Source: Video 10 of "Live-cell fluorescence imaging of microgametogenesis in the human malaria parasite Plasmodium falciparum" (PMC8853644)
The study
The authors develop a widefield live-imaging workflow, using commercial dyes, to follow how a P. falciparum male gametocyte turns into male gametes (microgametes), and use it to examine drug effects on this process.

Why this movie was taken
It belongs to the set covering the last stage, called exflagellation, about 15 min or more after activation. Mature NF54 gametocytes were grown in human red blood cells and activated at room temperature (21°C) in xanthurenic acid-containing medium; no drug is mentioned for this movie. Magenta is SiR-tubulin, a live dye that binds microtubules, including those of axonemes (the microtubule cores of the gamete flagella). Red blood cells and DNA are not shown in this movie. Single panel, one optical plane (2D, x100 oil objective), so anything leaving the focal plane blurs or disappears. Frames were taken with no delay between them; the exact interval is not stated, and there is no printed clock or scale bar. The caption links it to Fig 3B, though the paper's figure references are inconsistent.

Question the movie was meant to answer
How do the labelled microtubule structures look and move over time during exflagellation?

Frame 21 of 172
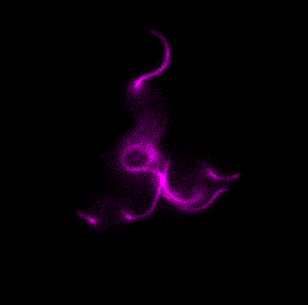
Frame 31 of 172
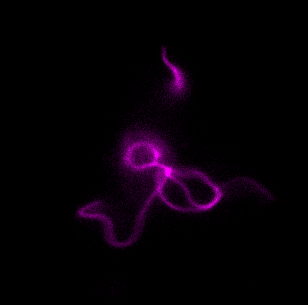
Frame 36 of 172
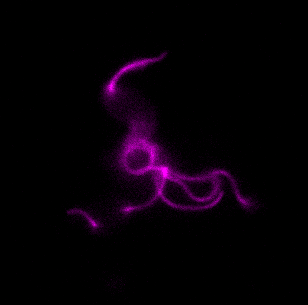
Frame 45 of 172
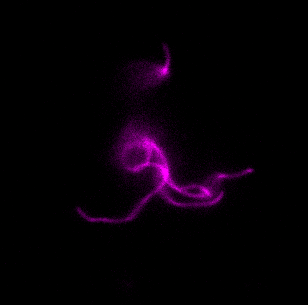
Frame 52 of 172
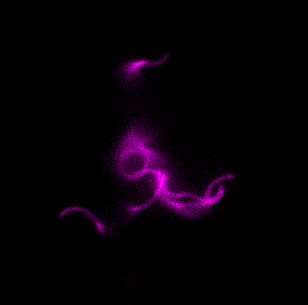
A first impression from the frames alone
The opposite gamete's tip is confined, and its inner arm may pay slack in and out as the bends deepen. Seen: after ranging far out at frames 6-12, the opposite gamete's tip falls in a much smaller region from about frame 20, although its middle changes from flat to deeply troughed (compare 31, 45, 64, 98, 157). In several sampled views a long arm goes with a shallow outer part (64, 69, 157), while deep troughs show little or no arm (31, 98). Frame 172 shows both a trough and a short arm. The notes report that arm plus outside length stays constant where measurable. Inference: tip-to-crossing distance may be partly fixed by contacts at both places, so a deeper wave draws axoneme through the crossing and a flatter one pushes it back. The sliding would then be driven by the gamete's own bending, with no separate pulling by the residual body. The fit is imperfect: the tip also moves inward around 128-147, so it is confined but not strictly pinned.

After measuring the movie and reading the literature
A held malaria gamete slides as it bends
In one clear malaria male gamete, whose outer end stays in a small area, the visible outer part and a short piece on the far side of the crossing with its sister gametes trade length one for one in the frames where both can be seen, as if one thread of fixed length slides to and fro.

A Plasmodium falciparum male gamete is little more than a flagellum. Here several form a bundle and one points the opposite way. The first reader suggested that its tip becomes confined and that an inner arm gives and takes slack as it bends.

What speaks against this comes first. If the gamete has fixed length, a short outer part requires an arm. In 33 traced frames with a short outer part I found none, 22 of them in frames 101-127. It could lie in the bundle or out of plane. Brightness at the crossing supports that for frames 25-61 but goes the other way in 101-127, where the positive control is also too weak to rely on. The sliding is therefore shown only where the arm can be seen.

There it is convincing. In 24 well-focused frames the outer part varies from 88 to 125 px and the arm from 14 to 61, yet their sum stays at 147.7 +/- 2.9 px. No shuffle within episodes in 20,000 matched that, and pairing with the next frame's arm more than tripled the scatter. With defocused and mis-traced frames included, the sum is much looser, 141.6 +/- 9.9 px. In four early frames, with the gamete almost wholly outside, it measures 150-153 px; only frame 8 shows a clear gap from the bundle. One thread sliding through the crossing is the simplest reading.

The arm shortens as the outer bends deepen (within-episode r=-0.82), while tip-to-crossing distance has no significant relation. With fixed length this is largely geometry. Whether its own beat, its neighbours or the residual body supplies the force is untested.

Tip spread falls from 29 to 6-10 px after frame 20, but the tip drifts by about 20 px, so it is softly held rather than pinned. All three S11 tips also settle as motion declines, so falling motility may contribute. In S15 a tip stays at a red cell, and the paper reports such adhesion; here no red cells are visible. Through-sliding has one faint parallel, in S12, among four other movies; its traced length varies 129-157 px.

The source passages and Fig 3, S1 and S2 Figs report emergence and adhesion, not sliding. Opened papers describe beating that drives gametes outwards. What remains new is a length exchange in one gamete, modest and without scale or clock.

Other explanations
1. The arm is another gamete's end. For: arm absent in 33 short frames; it runs beside the bundle near frames 70-73. Against: constant sum, slope -1, lost on shuffling or a one-frame offset, and agreement with the early whole length. 0.08.
2. Focus or tilt mimics it. For: defocus lowers the sum by 10-45 px, and hidden-arm frames require out-of-plane lengths. Against: tilt should not conserve the sum. 0.05 for the arm-visible frames.
3. Tips settle because motility falls. For: normalised frame difference falls 0.68 to 0.48, and S11 tips settle as motion falls 0.74 to 0.40. Against: in S10 the tip has settled by about frame 20, before most of the fall, and deep bends persist (98, 146, 170). 0.25 as main cause.
4. Residual body pulls the gamete in. For: it moves inward between frames 8 and 20. Against: the arm end looks free beyond the crossing (64, 147-159). 0.1.
5. Neighbouring beating axonemes push it. Not tested; 0.35 as a major driver.

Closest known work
Nearest, opened: PMC8853644 (same movies; rapid emergence and red-cell adhesion; no reversible sliding or length exchange). PMC4150949, opened in passages: beating completes cytokinesis and frees gametes; fast and slow beats; no sliding back. PMC2944832, opened in passages: beating drives axoneme and membrane outwards from the residual body; no reversal. PMC10719364, opened in passages: P. berghei, fixed volume EM, basal bodies emerge first, axonemal band might limit intertwining. PMC13485598 opened, search words absent. PMC13196769 not opened (abstract only): gametes lacking Pfs230 cannot bind red cells. Left as new: reciprocal outer/arm length in a gamete that had come almost fully out. Ten or fewer word searches of open papers; older exflagellation studies were not reachable.

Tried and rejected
All 41 marked frames: sum 141.6 +/- 9.9 px, because defocused outer parts are short-cut; replaced by an intensity rule but reported. Pooled r(arm, excess) -0.29 (41 frames), -0.54 (25), -0.59 (26), against -0.82 within episodes (24), since chord differs between episodes. Looking for a hidden arm in 15 sample frames between 86 and 127 by eye: none resolved. Brightness test for a hidden arm: mixed, contrary in 101-127. Frame 9 early length (117 px) rejected as defocused. Beat direction not attempted: frame interval unknown. Lengths stay in pixels.

